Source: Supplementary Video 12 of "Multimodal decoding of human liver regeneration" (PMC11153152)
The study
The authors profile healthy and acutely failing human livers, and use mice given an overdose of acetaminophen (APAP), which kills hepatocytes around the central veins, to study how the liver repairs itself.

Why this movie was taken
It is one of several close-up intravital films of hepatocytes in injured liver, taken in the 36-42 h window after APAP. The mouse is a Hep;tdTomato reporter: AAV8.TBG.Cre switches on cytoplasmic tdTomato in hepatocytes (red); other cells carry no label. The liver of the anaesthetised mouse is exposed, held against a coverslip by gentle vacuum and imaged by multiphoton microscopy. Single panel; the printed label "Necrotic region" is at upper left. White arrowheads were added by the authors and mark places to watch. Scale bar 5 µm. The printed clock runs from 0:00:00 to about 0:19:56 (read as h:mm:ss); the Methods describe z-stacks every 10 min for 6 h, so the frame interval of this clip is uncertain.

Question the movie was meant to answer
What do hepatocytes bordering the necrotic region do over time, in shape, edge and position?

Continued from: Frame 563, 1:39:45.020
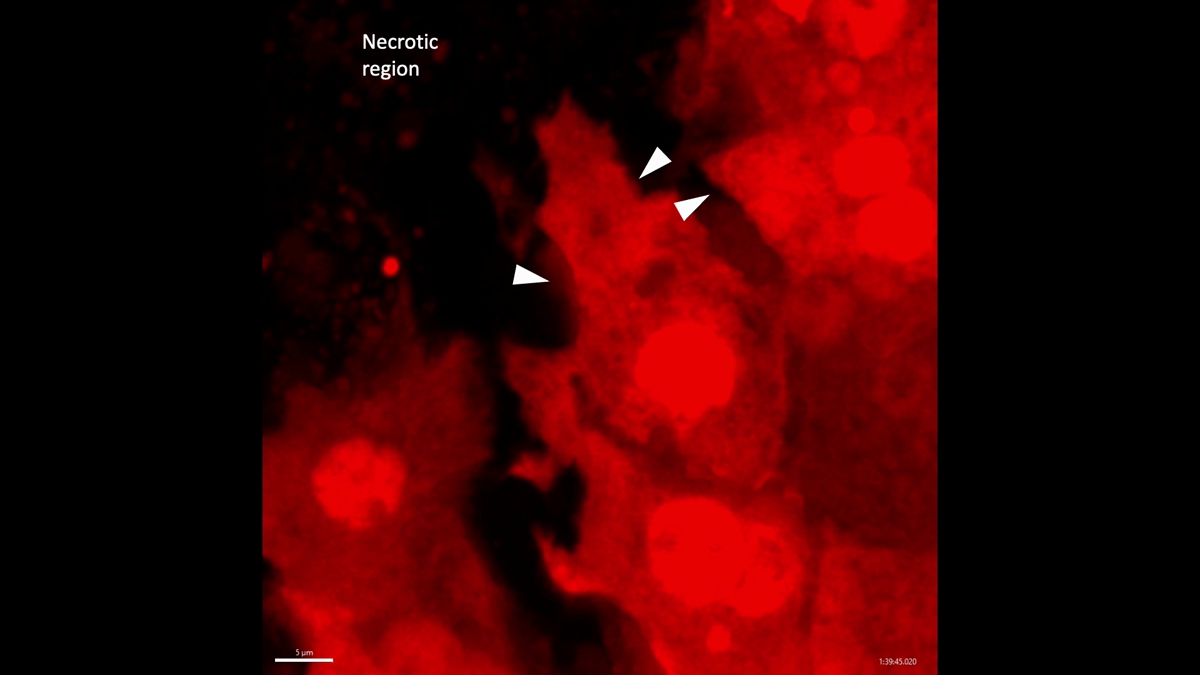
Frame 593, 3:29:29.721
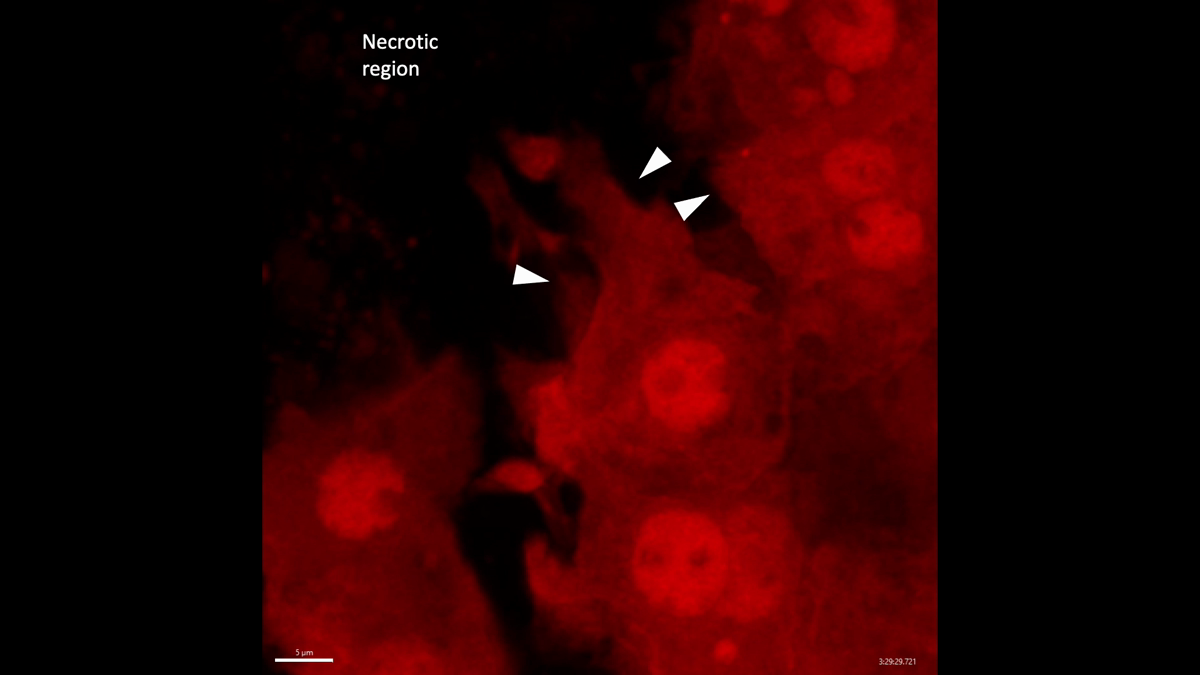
The edge hepatocyte again reshapes its margins around an anchored body in this replayed stretch, and the form of the flank facing the dark pocket suggests how. Between about 3:00 and 3:29 it turns from blunt to a smooth concave arc, spanning from near the strand at the tip to the dense lobe, which both hold position. Other adherent cells bow inward in such arcs between fixed adhesions under actomyosin contraction (PMC8391736), so that is plausible here. The dim veil outside the arc argues against retraction of the whole edge: its outer limit stays about 11 µm from the nucleus while the thick margin moves in by 1-2 µm. Thicker cytoplasm may be drawing away from a thin flap, or the plane may be tilting.

The cytoplasmic spot, faint at about 2:20, is round and distinct again by 2:40, just as the process over the dimmer strip becomes pointed. A small shift of plane may therefore contribute to that protrusion, which makes it less secure. By 3:29 the spot has almost faded, as a vacuole or droplet leaving the plane would. No nucleus condenses or divides.

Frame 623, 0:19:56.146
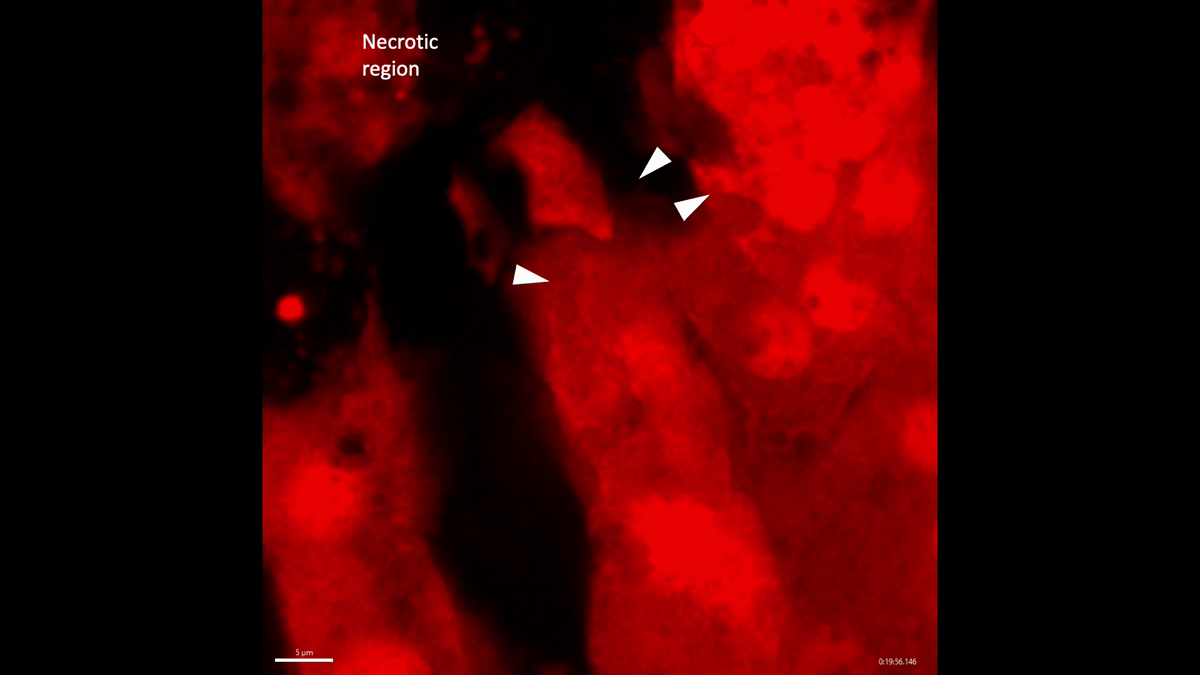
The edge hepatocyte stays anchored as its margin softens in this replayed late stretch, while the cells around it say more about survival. In the hepatocyte across the channel, the nuclear notch at 3:29 looks enclosed by tdTomato at 3:39, and further dark spots appear by 3:59. I can now call it a nucleolus with more confidence; several nucleoli in a round nucleus fit a living interphase cell, not one dying or in mitosis.

After the clock restarts, the brighter neighbour carries many small, round unlabelled spots by 0:20, and the cell across the channel has a larger one. Lipid droplets or vacuoles are likely. Regenerating livers transiently store fat, at least after partial hepatectomy (PMC11842221), and APAP injury can also vacuolate hepatocytes, so these spots cannot separate repair from stress. They are not evident late on, but the depth differs, so clearance is not shown.

A round, tdTomato-dense body about 2 µm wide is also in the necrotic region, entering at the edge of view by 0:10 and fully in view at 0:20, probably hepatocyte debris. No cell divides.

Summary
Surviving hepatocytes beside the necrotic region seem to remodel their free margins while their bodies stay anchored, probably by adhesion to neighbours or matrix. The movie shows about 4 h 40 min of real time at one frame per 10 min, replayed about twenty times in the file, so later passes add no new events.

From 0:00 to 0:50, much apparent joining of cell pieces and channel narrowing probably reflects changing depth: nuclei enter or leave view, and most of the narrowing falls between 0:20 and 0:40. The edge hepatocyte's toothed flank then approaches its neighbour, mainly between 1:00 and 1:20, while its nuclear profile also widens, so depth may still contribute. It forms a pointed process between about 2:10 and 2:40, which blunts by 3:59. Between 2:20 and 2:40 its tip rounds into a knob that stays bridged to the cell. The opposite flank turns concave between 3:00 and 3:29, then rounds outward by about 4:09, while a thin veil outside it hardly moves. From 1:39 to 3:29 its nucleus shifts by only about 1.4 µm and stays 29-30 µm from the nucleus across the channel. Actin-driven protrusion and actomyosin contraction could explain these changes, but neither is labelled. No division or new hepatocyte death is visible. The necrotic region remains open, with 28-30% of the view unlabelled from 0:40 to the end. In the paper's Video 7, by contrast, the unlabelled share falls to less than half its starting value over a similar time.

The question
Partly answered. Bordering hepatocytes have irregular, toothed or pointed margins that change over tens of minutes. The movie's legend calls such cells motile, with ruffling and lamellipodia; the margins fit that, but frames 10 min apart cannot show ruffling. The best comparison is 1:39:45 with 3:29:29, when nuclei are clear in both: the flank becomes concave, the tip changes from pointed to knobbed, and the flank beside the neighbour forms a point. The nucleus barely moves and the tip stays 21-23 µm from it, so this clip shows reshaping without clear migration. The gap beside the neighbour does not seal and darkens near the tip. Frames from 0:00 to 0:20 do not measure movement reliably, because depth changes. A single plane cannot fully separate protrusion from overlapping cytoplasm, and a few hours cannot exclude slower migration.

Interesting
1. The edge hepatocyte's concave flank spans between a strand at its tip and a dense lobe, suggesting contraction between fixed adhesions, as in other adherent cells (PMC8391736). The thin veil beyond it holds its place, so thick cytoplasm may withdraw without moving the cell's free edge. Confidence is low to moderate, given possible tilt. Imaging full z-stacks with F-actin and adhesion reporters, then inhibiting myosin II, would test this.

2. Round, tdTomato-dense bodies about 2 µm wide sit near nuclei in the neighbour and in the binucleate cell below from about 1:30 to 4:39. The one in the binucleate cell dims with the cells. The one in the neighbour nearly vanishes at 3:29, returns by 3:39 and then stays bright while the cells fade. They could be micronuclei, since nuclei also concentrate tdTomato, or inclusions, engulfed fragments or, for the persistent one, an autofluorescent granule. Their presence is fairly certain; their identity is not. DNA, lamin and LAMP1 staining, with a second emission channel, would distinguish them.

3. A dense particle in the necrotic region stays nearly still from 1:20 to 2:00 but is gone by 2:10. An unlabelled phagocyte may have removed hepatocyte debris, but confidence is low because it could have left the plane. Imaging volumes with labelled macrophages and neutrophils, then depleting each, would test this.

